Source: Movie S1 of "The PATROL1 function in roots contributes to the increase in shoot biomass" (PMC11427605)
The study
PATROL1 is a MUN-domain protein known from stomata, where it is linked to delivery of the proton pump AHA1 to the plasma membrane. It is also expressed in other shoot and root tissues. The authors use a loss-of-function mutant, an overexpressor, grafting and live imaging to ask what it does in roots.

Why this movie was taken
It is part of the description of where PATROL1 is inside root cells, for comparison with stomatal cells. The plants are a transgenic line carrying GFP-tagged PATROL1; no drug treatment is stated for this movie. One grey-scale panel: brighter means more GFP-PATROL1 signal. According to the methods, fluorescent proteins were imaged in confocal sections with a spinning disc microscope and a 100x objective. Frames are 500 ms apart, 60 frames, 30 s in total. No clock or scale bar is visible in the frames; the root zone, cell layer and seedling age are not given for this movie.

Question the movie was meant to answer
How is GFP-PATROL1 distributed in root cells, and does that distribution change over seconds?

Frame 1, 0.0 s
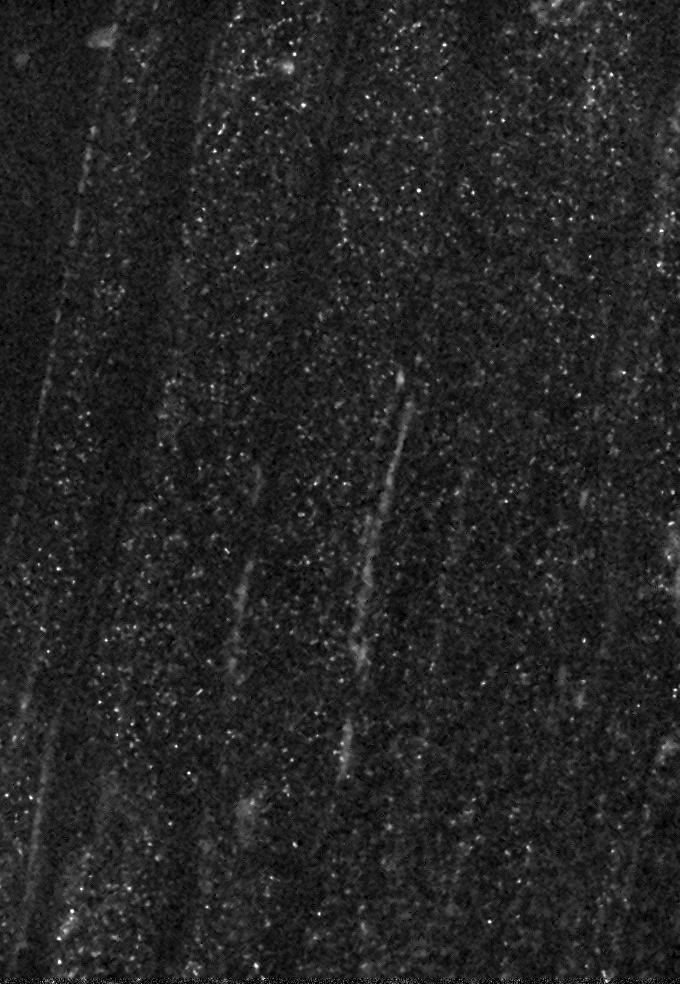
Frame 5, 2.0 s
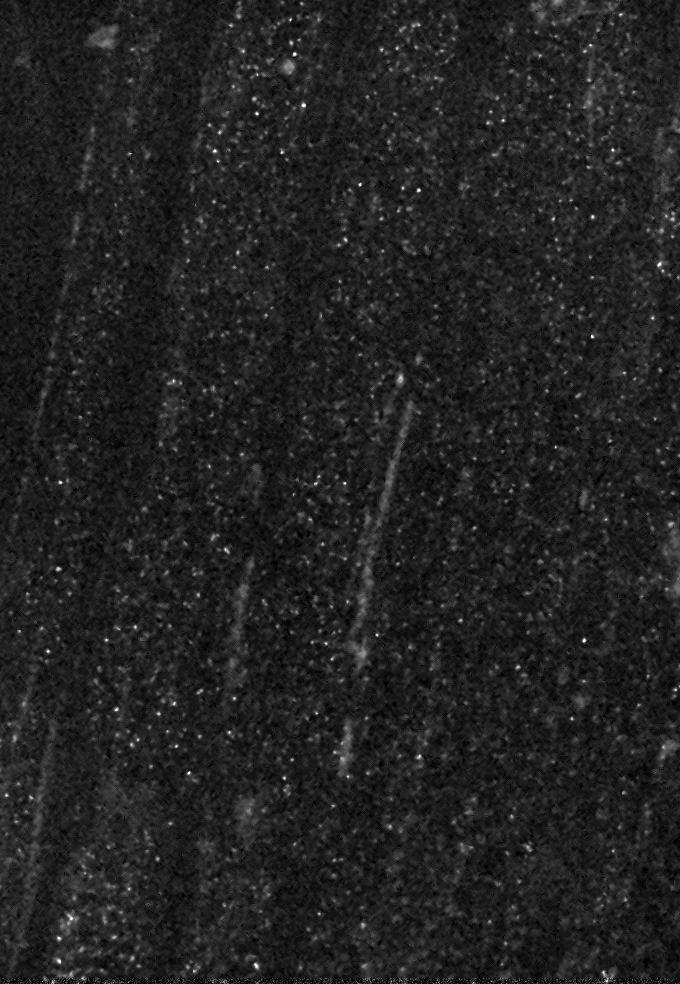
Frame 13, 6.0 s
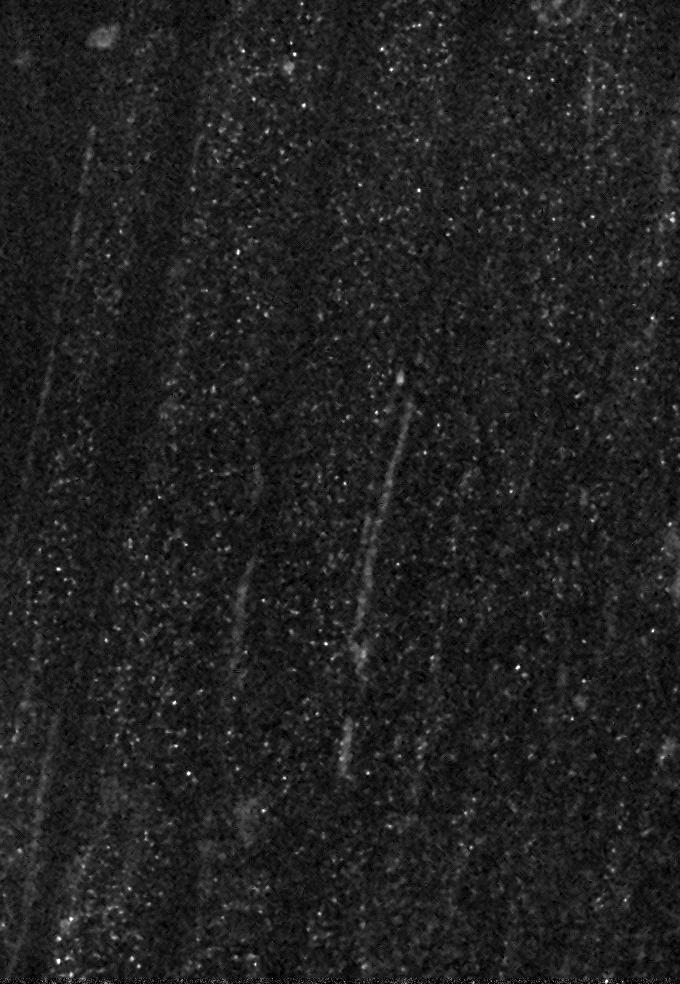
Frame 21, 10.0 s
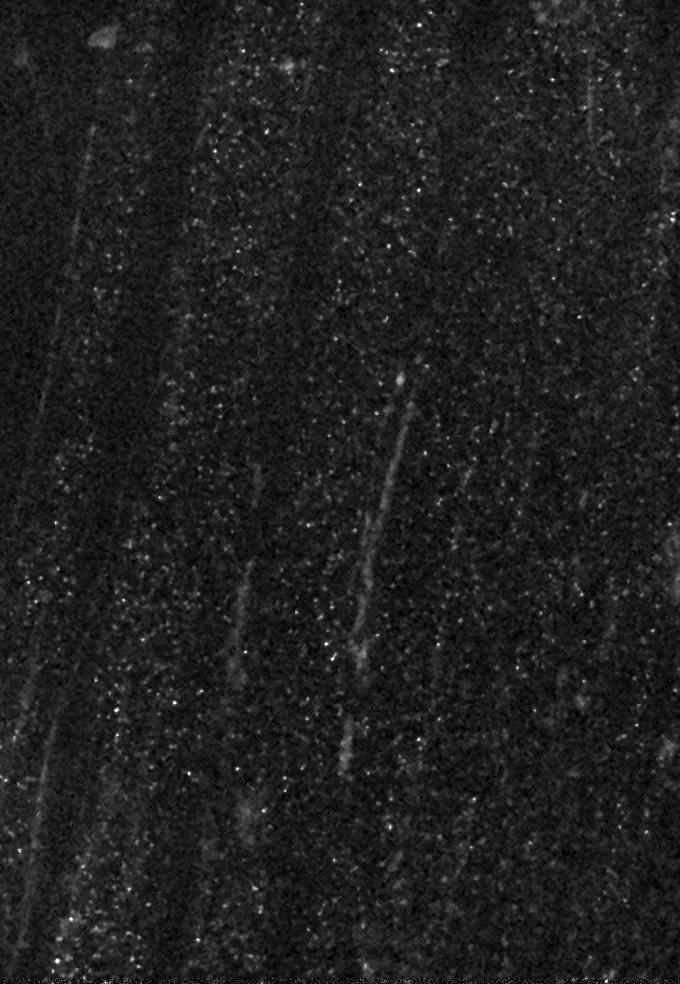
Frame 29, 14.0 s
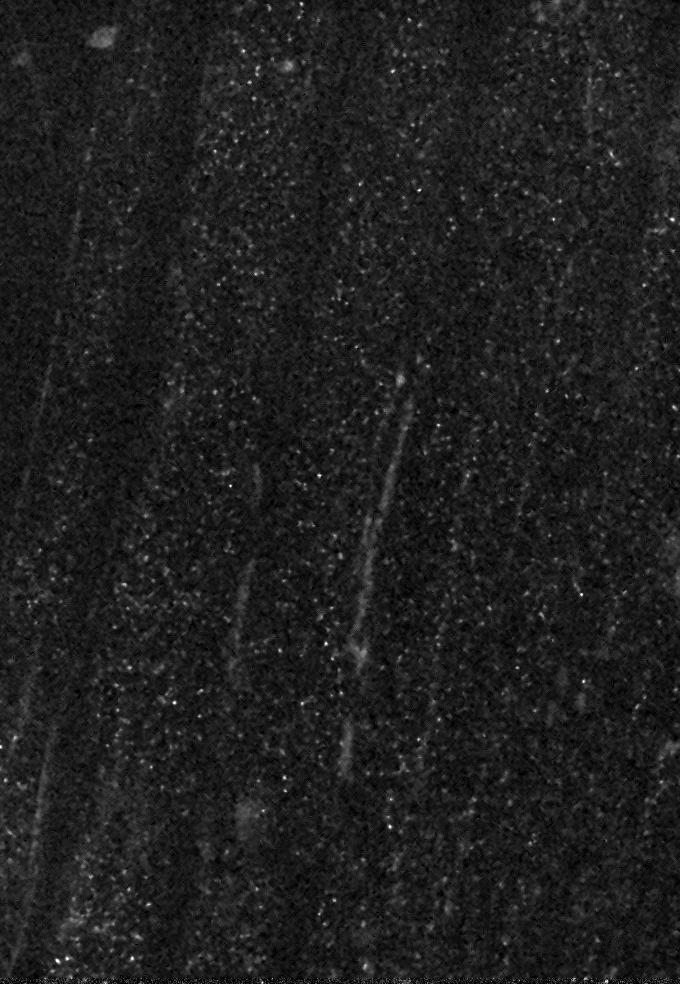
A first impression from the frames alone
PATROL1 sites fill over seconds and empty within about one second, without moving. Several sites followed from arrival to loss gain signal over several seconds, then go dark within about one second in the same place. A simple binding and unbinding equilibrium should make rise and fall look alike. Gradual recruitment ended by one event, such as vesicle fusion followed by dispersal of the tethering or priming machinery, would give this shape. Sudden departure of a whole compartment is the main rival. Choosing bright examples by eye may exaggerate the asymmetry.

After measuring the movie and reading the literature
PATROL1 dots build slowly, then vanish abruptly
In one movie of root cells, most bright spots of the membrane-delivery protein PATROL1 that could be followed from start to end gained signal over several seconds in one place and lost it much faster, often within about a second; what ends them is not known.

First, what could not be tested: there is no second movie, no cargo or fusion marker, and 0.5 s frames cannot resolve the loss itself. The cause of loss is therefore inference; the shape is measurement.

PATROL1 has a domain like that of animal Munc13, which prepares vesicles for fusion. If its dots were only places where molecules come and go at equilibrium, the reversed movie would look the same. It does not. Among events with both ends visible, found without regard to shape, the rise outlasts the fall in 155 of 183, with 24 the other way and 4 equal; looser detection gives 462 of 616 with 131 opposite. The median rise is 7 s. The median fall reads 4 frames on a smoothed trace where an instant step would read 3, so it is about 1 s; a quarter of falls are much slower. Simulated symmetric events show no such bias.

Two independent tests agree. A filter that treats rises and falls alike finds 608 abrupt losses and 71 abrupt gains, with losses ahead in all 24 tiles; without bleaching correction it finds 368 and 29. Pixel changes are skewed to falls at every lag. The three sites named by the first reader vanish at the stated times. Drift, codec lag, bleaching and shared focus change do not account for it. It remains a tendency: 55% of loosely detected losses finish in two frames, against 33% in reverse.

A collective, mostly irreversible ending is well supported at bright sites. Fusion is one candidate: yeast Sec1 also accumulates more slowly than it dissipates, and mammalian exocyst leaves soon after fusion following about 10 s of residence. Departure of the compartment is nearly as good: clathrin in Arabidopsis roots has this profile, and new bright spots near a lost site are somewhat commoner at loss (39-40%) than before (28-32%), though equally common some seconds later. Disassembly without fusion also remains. Root AHA1 localisation did not depend on PATROL1 in this paper, so even the cargo is unknown.

The source reports residence for several seconds and disappearance at one site; Fig. 5 and the supplement show no time course of single dots. The closest opened match is yeast Sec1. What is left as new is the slow-rise, fast-loss shape for PATROL1 in one root field. Earlier PATROL1 papers I could not open may already contain it.

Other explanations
1. The whole compartment departs, including endocytosis-like scission: about 35%. For: clathrin in Arabidopsis roots rises gradually and falls rapidly (PMC5401915); departure traces exist (PMC8691179). A new bright spot within 6-19 px appears in 39-40% of losses (n=345) against 28-32% before; this speaks for departure in up to about a tenth of events, but the rate is also 34-40% 2-5 s afterwards (similar), so it is ambiguous. Against: no centroid shift before loss. Axial departure within 0.5 s is not excluded.
2. Triggered disassembly without fusion: about 20%. For: PAO lowers dot density (Fig. 5d). Its timing effect is untested.
3. Photobleaching: under 3%. Loss excess holds in both halves, with and without correction.
4. Focus, drift, splice or codec: under 2%. Neighbours are not lost together (5.3% of 1872 pairs within one frame, null 5.4%).
5. Choice by eye: rejected.
6. Reversible equilibrium binding as the only process: rejected for the followed sites.

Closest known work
Nearest opened: PMC9671497 (passages): averaged yeast Sec1-mNG puncta accumulate more slowly than they dissipate near fusion. Same shape; different protein, organism and lifetime (about 2 s).
PMC5401915 (passages): Arabidopsis root clathrin, same tissue and shape, but endocytic.
PMC11427605 (source, passages): same movie; residence of several seconds, no asymmetry.
PMC8745698 (passages): reports PATROL1 overlap of 1-2 s with cellulose synthase complexes, citing Zhu 2018; same protein, much shorter.
PMC6277416 (passages): mammalian exocyst arrival and departure about fusion; similar time scale.
PMC8691179 (passages): plant coat departure traces.
Not opened: Zhu 2018, Hashimoto-Sugimoto 2013, Higaki 2014 (not returned by searches); they may hold PATROL1 traces.
Left as new: the measured slow-rise, fast-loss shape for PATROL1 in root cells.

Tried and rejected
Halo of signal after loss (+1.4 grey levels at 6-8 px): produced largely by the centre-minus-surround detector; with centre-only selection about +0.4 remains, persists, and also appears in the reversed movie; rejected as dispersal. Final burst in the last 1.5 s of the aligned mean: coincides with the selection window; not claimed. Annulus maximum +2 at loss: same surround bias. The rise/fall contrast of loss-selected sites is biased by selection and was replaced by the unselected test in a check. Synchronous neighbour loss: none.

